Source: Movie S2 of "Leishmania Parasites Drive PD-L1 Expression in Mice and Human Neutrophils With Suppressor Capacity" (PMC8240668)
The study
The authors examine the immune-checkpoint ligand PD-L1 on mouse and human neutrophils exposed to Leishmania parasites, in culture, in infected mice and in human skin lesions.

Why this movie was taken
It is part of the intravital confocal imaging of ears of living, anaesthetised BALB/c mice. This ear was infected with L. amazonensis promastigotes for 1 h. Anti-Ly6G-FITC (neutrophils) and anti-PD-L1-APC antibodies were injected into the ear; the methods give 2 h between antibody injection and anaesthesia for imaging. The paper does not state which display colour is which antibody: FITC normally emits green and APC far-red, but the colours may have been reassigned, so the mapping of red and green is unsure. White arrowheads mark autofluorescence of skin hair. Single panel, 10x objective with 2x zoom, scale bar 62 µm. A clock is printed at top right, but it reads zero in both the first and last usable frames; the frame interval is not stated.

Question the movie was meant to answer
How do neutrophils behave in the ear early after infection, and what is their PD-L1 labelling?

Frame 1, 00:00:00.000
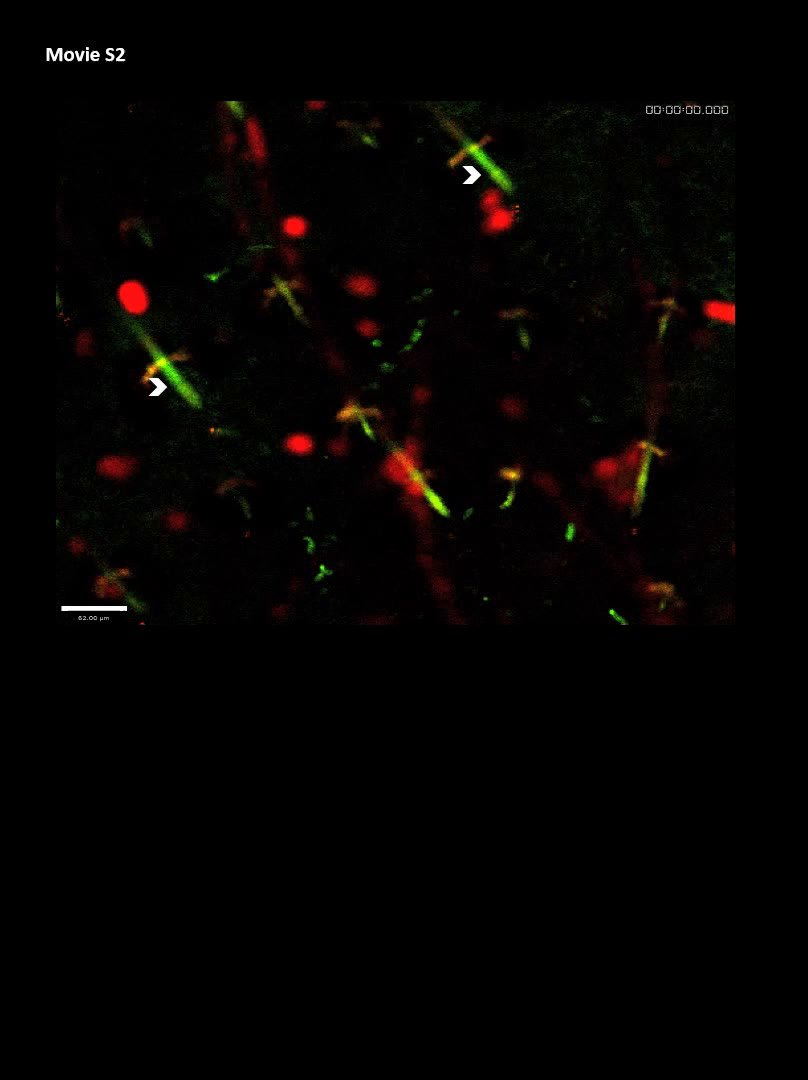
This is living ear skin, where thin dermis surrounds hair follicles, their sebaceous glands and small vessels. In injured or infected skin, neutrophils are known to leave venules within an hour or so, crawl through collagen and swarm toward damage; in L. major sand-fly bites, parasites lying near that damage are often taken up by them (PMC7660907). The experiment asks how neutrophils behave early in L. amazonensis infection and whether they display PD-L1, which restrains T cells by engaging PD-1. The parasites are unlabelled, so uptake cannot be read here.

Two labelled populations are visible and look largely separate. Small, bent or beaded bodies, roughly 8–20 µm long, lie scattered or in short files between the follicles; their size and irregular outline fit neutrophils. They share a channel with the strongest hair autofluorescence, which suits FITC and so Ly6G, and in companion recordings arrows marking circulating PD-L1-negative neutrophils point to such bodies, so the assignment is well supported. The other signal, by exclusion PD-L1 plus autofluorescence, fills rounder bodies, many 20–30 µm across, large for single mouse neutrophils; they could be clusters, other PD-L1-bearing cells, gland tissue or defocused cells. Fainter bands in that channel may be vessels or follicles. Where both signals coincide, it is mostly on hairs, so it is not evidence of PD-L1 on neutrophils. Movement cannot be judged yet.

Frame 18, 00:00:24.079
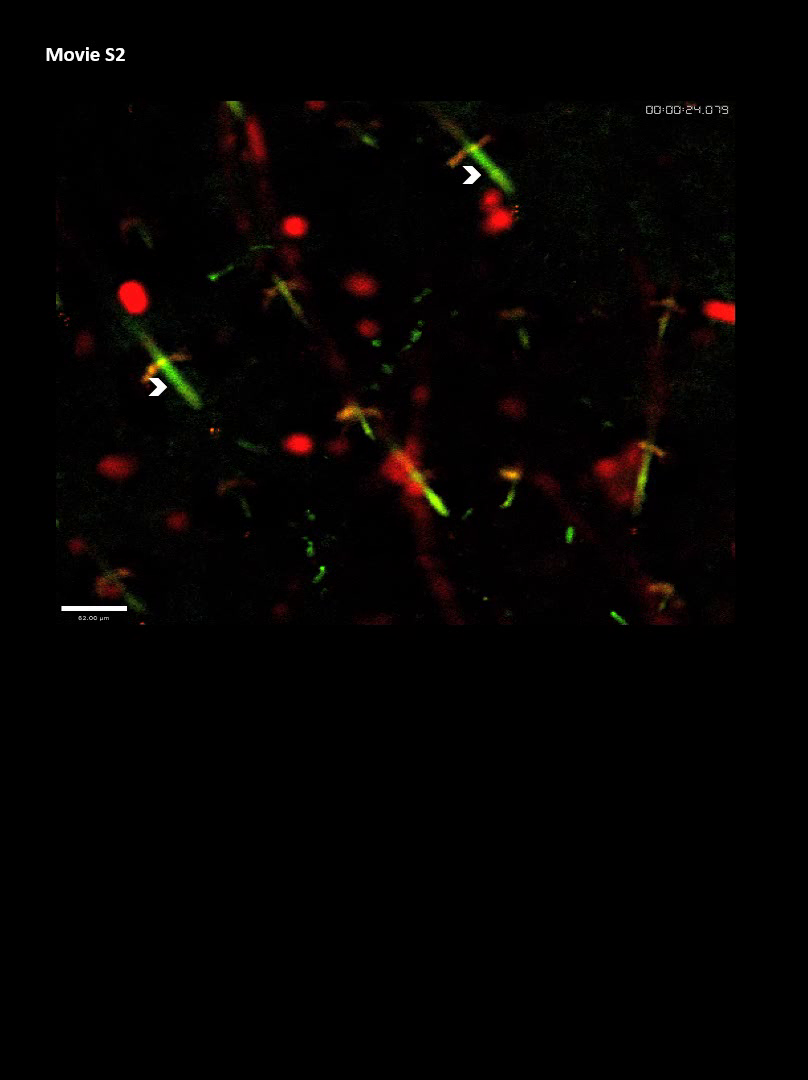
Most Ly6G-labelled neutrophils are holding their place and reshaping, while one is suddenly carried off, as if inside a small vessel. A faint elongated cell beside a pair of tiny bright dots extends by only about 6 µm over 22 s; by 0:24 it lies about 25 µm farther on, toward the nearest large rounded body. Covering that in one 2 s step means at least 12 µm/s, whereas neutrophils crossing connective tissue in infected mouse skin have a median near 8 µm/min (PMC2645696). Release from a vessel wall into slow flow fits better than crawling, though no vessel label proves it.

The elongated cell near the upper follicles slims from a forked form and pushes its front about 6 µm forward. In the lower file of cells, a three-lobed body draws in one lobe and becomes slender with a bright tip, and the hooked cell above it straightens. These changes suggest actin-driven protrusion and myosin-driven retraction, though cells tilting through the focal plane could contribute. Hairs stay fixed, so tissue drift is not the cause.

The large rounded bodies keep their place and shape, making gland tissue or resident cells likelier than active neutrophils. The mobile cells show no clear gain of presumed PD-L1 signal.

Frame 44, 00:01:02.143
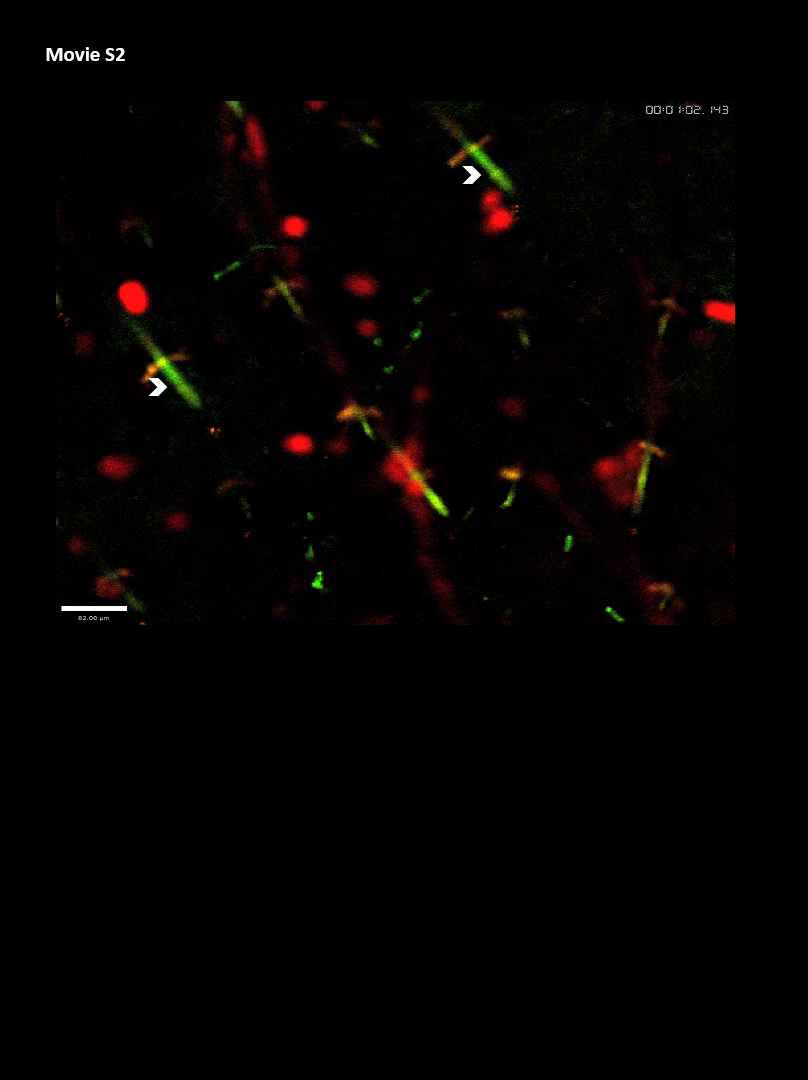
The cell group at the end of the lower file has probably just caught a passing neutrophil. By 0:26 the faint cell beside the twin dots is gone, and within the same 2 s the body at the end of that file, about 140 µm away, turns broad and branched and its total Ly6G signal nearly doubles. Reshaping alone would not add that much label, so a second cell most likely arrived, although one rising into focus could look alike. If it is the departed cell, it travelled at about 70 µm/s, close to the 57 µm/s mean rolling speed reported in normal mouse ear venules (PMC7700516). The group then gathers into a compact, bright mass, perhaps through myosin-driven contraction or close packing.

Other neutrophils creep. The oval cell between the follicles slides along its long axis by about 8 µm in 38 s, roughly 13 µm/min; this fits tissue crawling, but crawling on a vessel wall would look the same. The elongated upper cell shifts its bulk forward and its front gains about 8 µm. The cell at the lower tissue margin advances about 5 µm.

Headings differ and no swarm forms. The large rounded bodies stay fixed, and the moving cells show no visible presumed PD-L1 signal, although weak surface labelling could go undetected.

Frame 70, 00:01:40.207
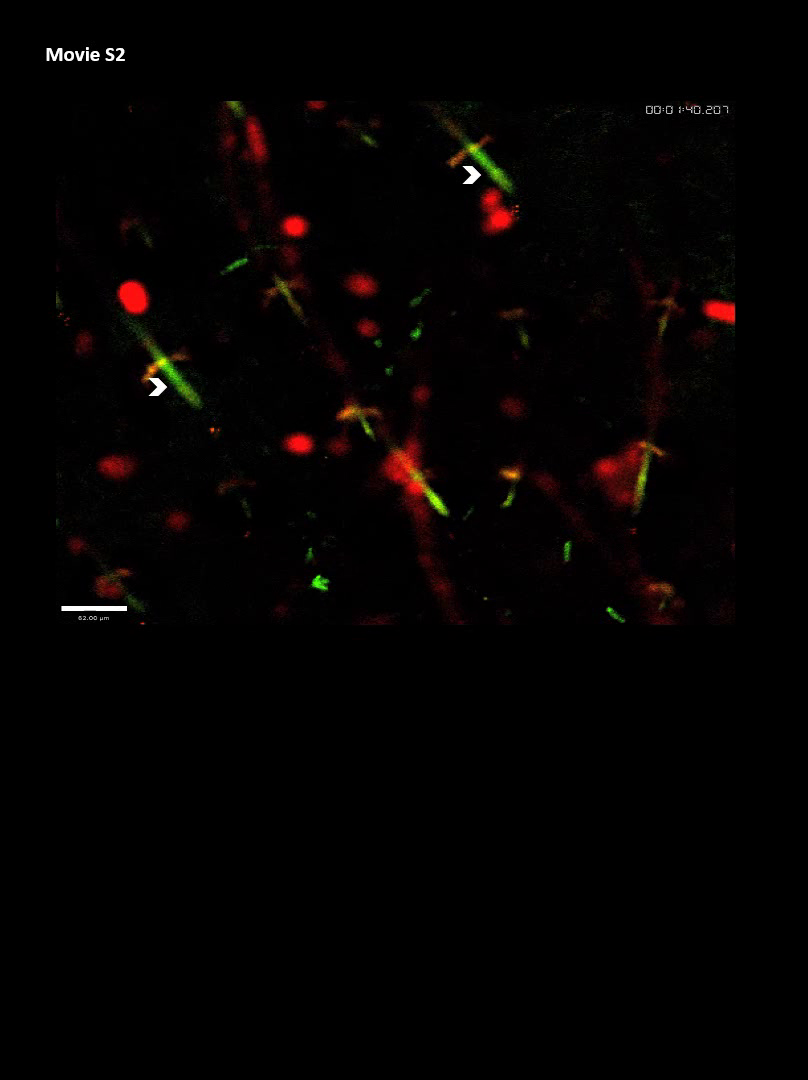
A second neutrophil seems to be delivered to the same lodged group, so a small vessel probably leads there. At 1:32 a compact body appears near the left-hand hair; by 1:34 only a faint streak is seen about 60 µm on, beside the twin dots, on the track the earlier cell used. By 1:36 it is gone, and in that same step the group at the end of the lower file gains about 45% in Ly6G signal and a new arm, becoming lobed by 1:38. About 30 µm/s over the visible part suits rolling or slow capillary flow. One cell passing and being caught is the simplest reading, but separate cells are possible.

Slow movement continues elsewhere. The oval cell between the follicles keeps its heading for about another 7 µm, near 11 µm/min. The elongated upper cell moves steadily, front and rear each gaining about 8 µm while its length stays near 30 µm, as expected when actin growth at the front is matched by myosin-driven retraction behind. The cell at the lower tissue margin makes little headway.

There is still no common heading or swarm. The large rounded bodies stay put, and the moving cells gain no visible presumed PD-L1 signal; 38 s is too short to judge induction.

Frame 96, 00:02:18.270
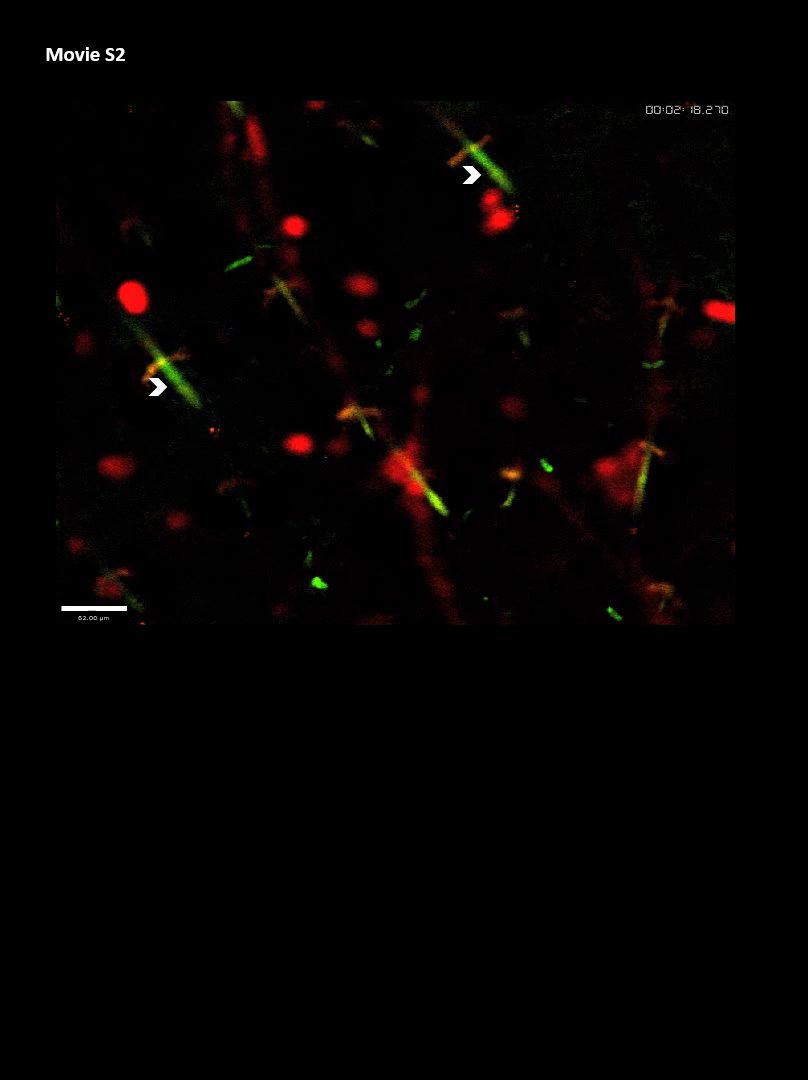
Several neutrophils now arrive fast and two of them stop, the clearest sign so far of blood-borne cells arresting in small vessels. A bright elongated cell appears at 1:48 beyond the right-hand follicle and has barely shifted by 1:50; by 1:52 a compact cell lies about 105 µm away near the end of a faint, vessel-like band, slides another 23 µm by 1:54, then stays put from 1:56. A second cell, beside the right-hand follicle at 1:54, lies about 46 µm away by 1:56, curved across the band along that follicle, and also holds. A third passes along the tissue margin at 2:08 and 2:10, about 90 µm apart, and is gone. If each set is one cell, speeds reach 23–50 µm/s, suiting rolling or flow followed by arrest, perhaps through selectins and then β2 integrins.

The oval cell speeds up, slipping about 11 µm between 1:50 and 1:54, then is gone by 1:56. That favours crawling on endothelium before detaching; leaving the focal plane remains possible, but stable neighbours rule out a general focus shift.

The elongated upper cell still creeps about 5 µm, the lodged group becomes compact, and the cell above it in the lower file edges closer. The newcomers show no visible presumed PD-L1 signal.

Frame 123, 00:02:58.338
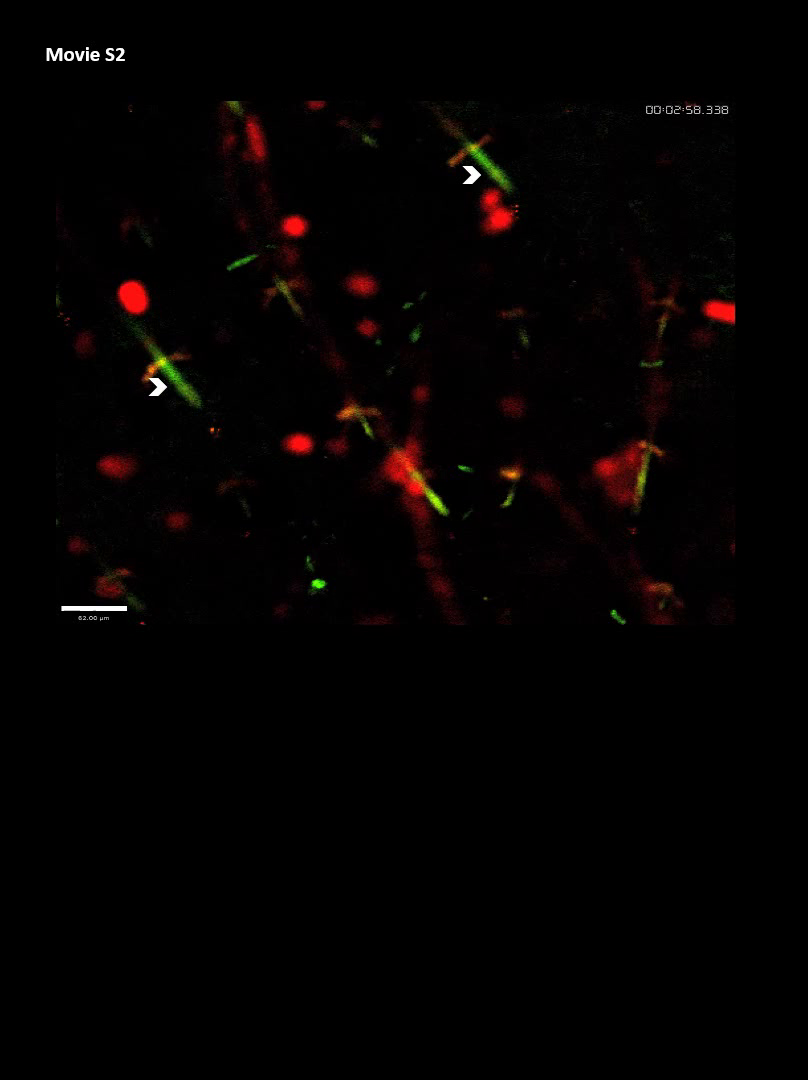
A lodged neutrophil is released and re-caught farther along, and this time it can be followed on the way. The bright cell near the end of the vessel-like band starts to shift at 2:26; at 2:28 it is stretched to about 20 µm, some 28 µm away, at 2:30 it is about 12 µm farther, and at 2:32 a compact body lies another 40 µm on, beyond the small hair follicle. The successive positions make one cell far likelier than an exchange: about 80 µm in 6 s, averaging 13 µm/s with pauses. That is much too fast for crawling and suits squeezing or rolling along a narrow vessel, although movement during the scan may add to the stretch. By 2:38 the cell has lengthened from about 10 to 13 µm, then stays put for 20 s, as if pressed along a capillary or spreading on endothelium through β2 integrins.

The curved cell across the right-hand band remains in place after about a minute. The lodged group at the end of the lower file rounds up, the cell above it still creeps toward it, and the elongated upper cell advances about 3–4 µm. The cell at the lower tissue margin slides back about 5 µm, reversing its earlier advance.

None shows visible presumed PD-L1 signal, and no swarm forms.

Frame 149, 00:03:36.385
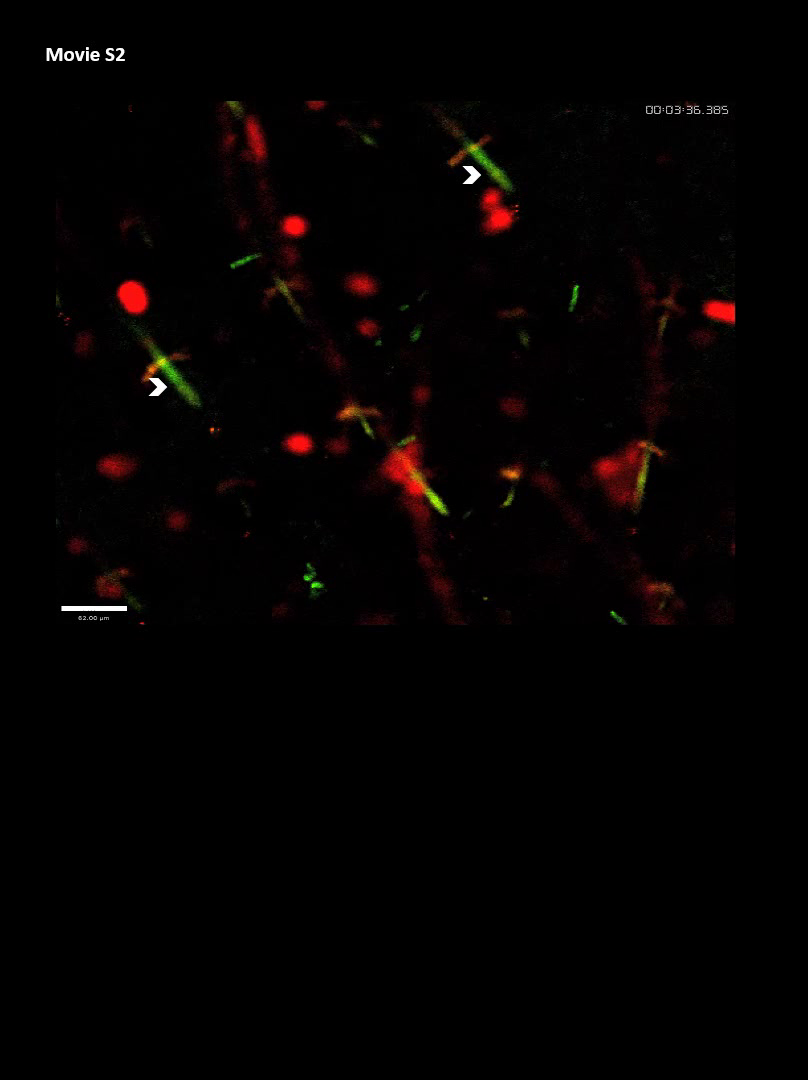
Two lodged neutrophils let go and relocate, strengthening the case for arrest and release inside small vessels. The streak beyond the small follicle lengthens to about 18 µm and bends, holding until 3:14; at 3:16 a small faint body lies about 56 µm away, and at 3:18 an elongated cell sits beside the large body at the central follicle. The curved cell on the right-hand band does not simply hold: from 3:00 it creeps about 13 µm along its own length, has shifted another 18 µm by 3:32, and at 3:34 a small body appears about 100 µm away, followed at 3:36 by a slender cell roughly 28 µm long. If each series is one cell, the fastest steps are about 28 and 50 µm/s, suiting flow or rolling once integrin bonds release; the second path also turns sharply, so exchange of cells remains possible there.

The rounded group at the end of the lower file separates at 3:10 into two bodies lying end to end, with no marked change in total Ly6G signal. That fits stacked cells sliding apart, as expected if two cells had joined it earlier. The elongated upper cell creeps only about 3 µm.

The central newcomer overlaps presumed PD-L1 signal only where the large body already lies, so this is not evidence of expression.

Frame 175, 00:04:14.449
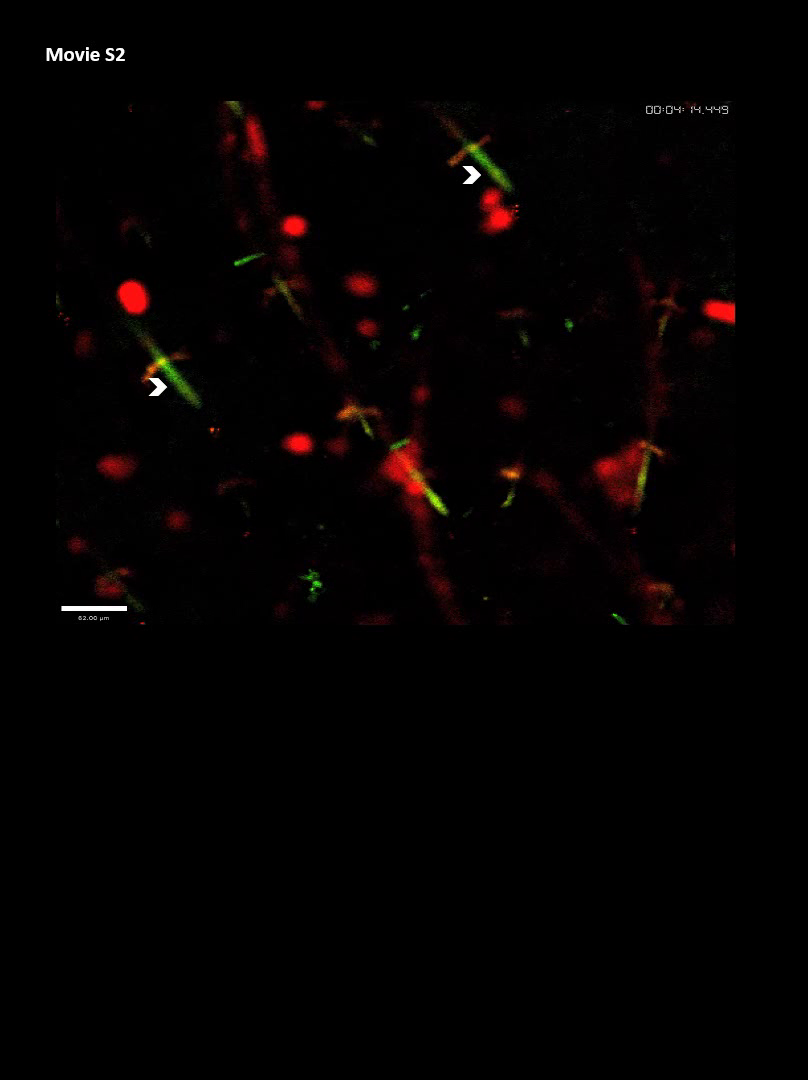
The neutrophils have mostly moved from abrupt displacement to holding on. The slender cell between the central and right-hand follicles slips about 20 µm along its own long axis in the first 2 s, roughly 10 µm/s, and stops by 3:40. Most of its shortening, from about 28 to 15 µm, happens in that same step, followed by a slow contraction to about 11 µm. One cell is the simplest reading, because the shift is less than its own length. It was probably drawn out along a narrow capillary, caught by integrin bonds and then gathered up; motion during the scan may exaggerate the first length, and tilting out of focus would shorten it too.

The central newcomer slips about 5 µm along its axis in the first 6 s, then barely creeps, and the elongated upper cell advances about 3–4 µm. The cell that has been creeping down the lower file reaches the lodged group by about 3:50, after some 23 µm at roughly 6 µm/min since the start. The group looks ragged but its total Ly6G signal stays nearly constant, so touching cells are likelier than fragmentation.

One neighbour joining is not a swarm, and the shortening cell shows no visible presumed PD-L1 signal.

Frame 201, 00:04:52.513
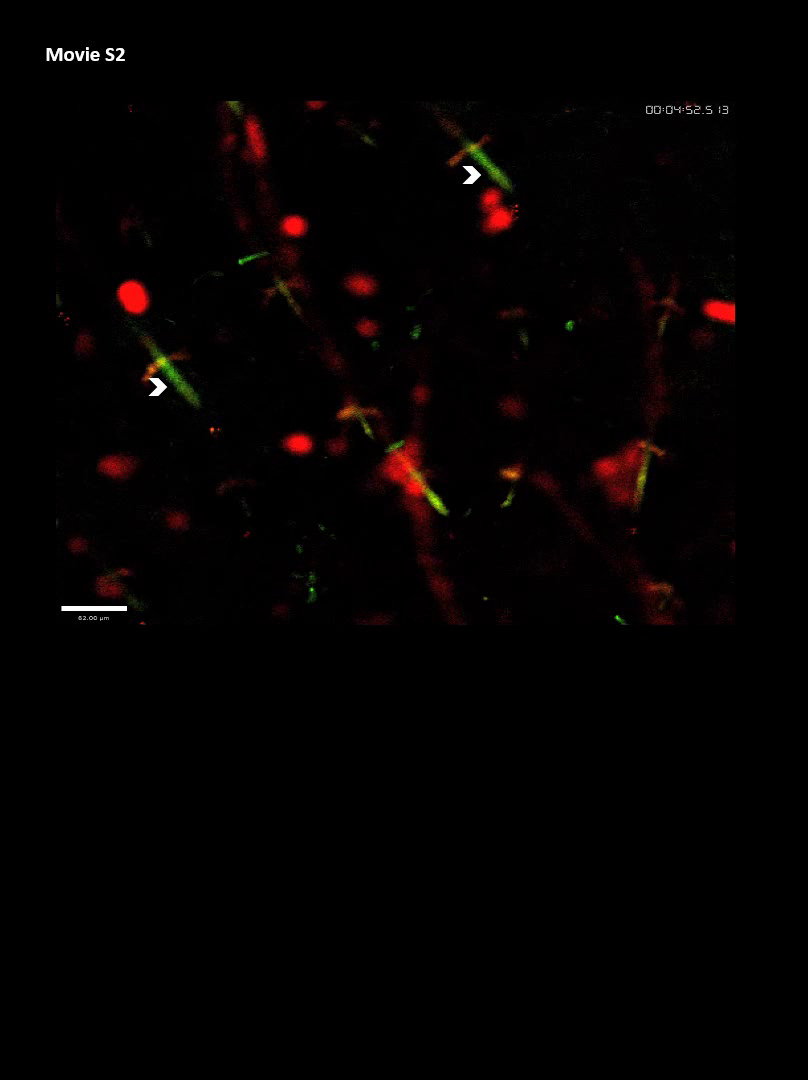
A neutrophil appears to leave the lodged group at the end of the lower file while the other cells hold or creep. Between 4:20 and 4:22 the compact bright part shifts about 12 µm across the group; by 4:24 it is gone, the group has lost nearly 40% of its Ly6G signal in one step, and a compact patch lies about 22 µm farther on the same heading. About 11 µm/s is too fast for crawling and suits release into a narrow vessel. The patch then stops, moving only a few micrometres by 4:52, as if caught again. It carries only about a quarter of the lost signal, so it may lie deeper or be only part of what left. The dimmer bodies that remain were already visible and keep their places, so a cell departing from a small group explains the change better than a cell breaking up. Shedding of Ly6G-bearing fragments by a dying cell remains possible; DNA trap release cannot be tested without a DNA label.

The elongated upper cell creeps about 3–5 µm and the central cell 3–4 µm, suggesting maintained adhesion and polarity. The shortened cell stays lodged and compact. No swarm forms around the remaining bodies, and none of the free-lying cells gains visible presumed PD-L1 signal.

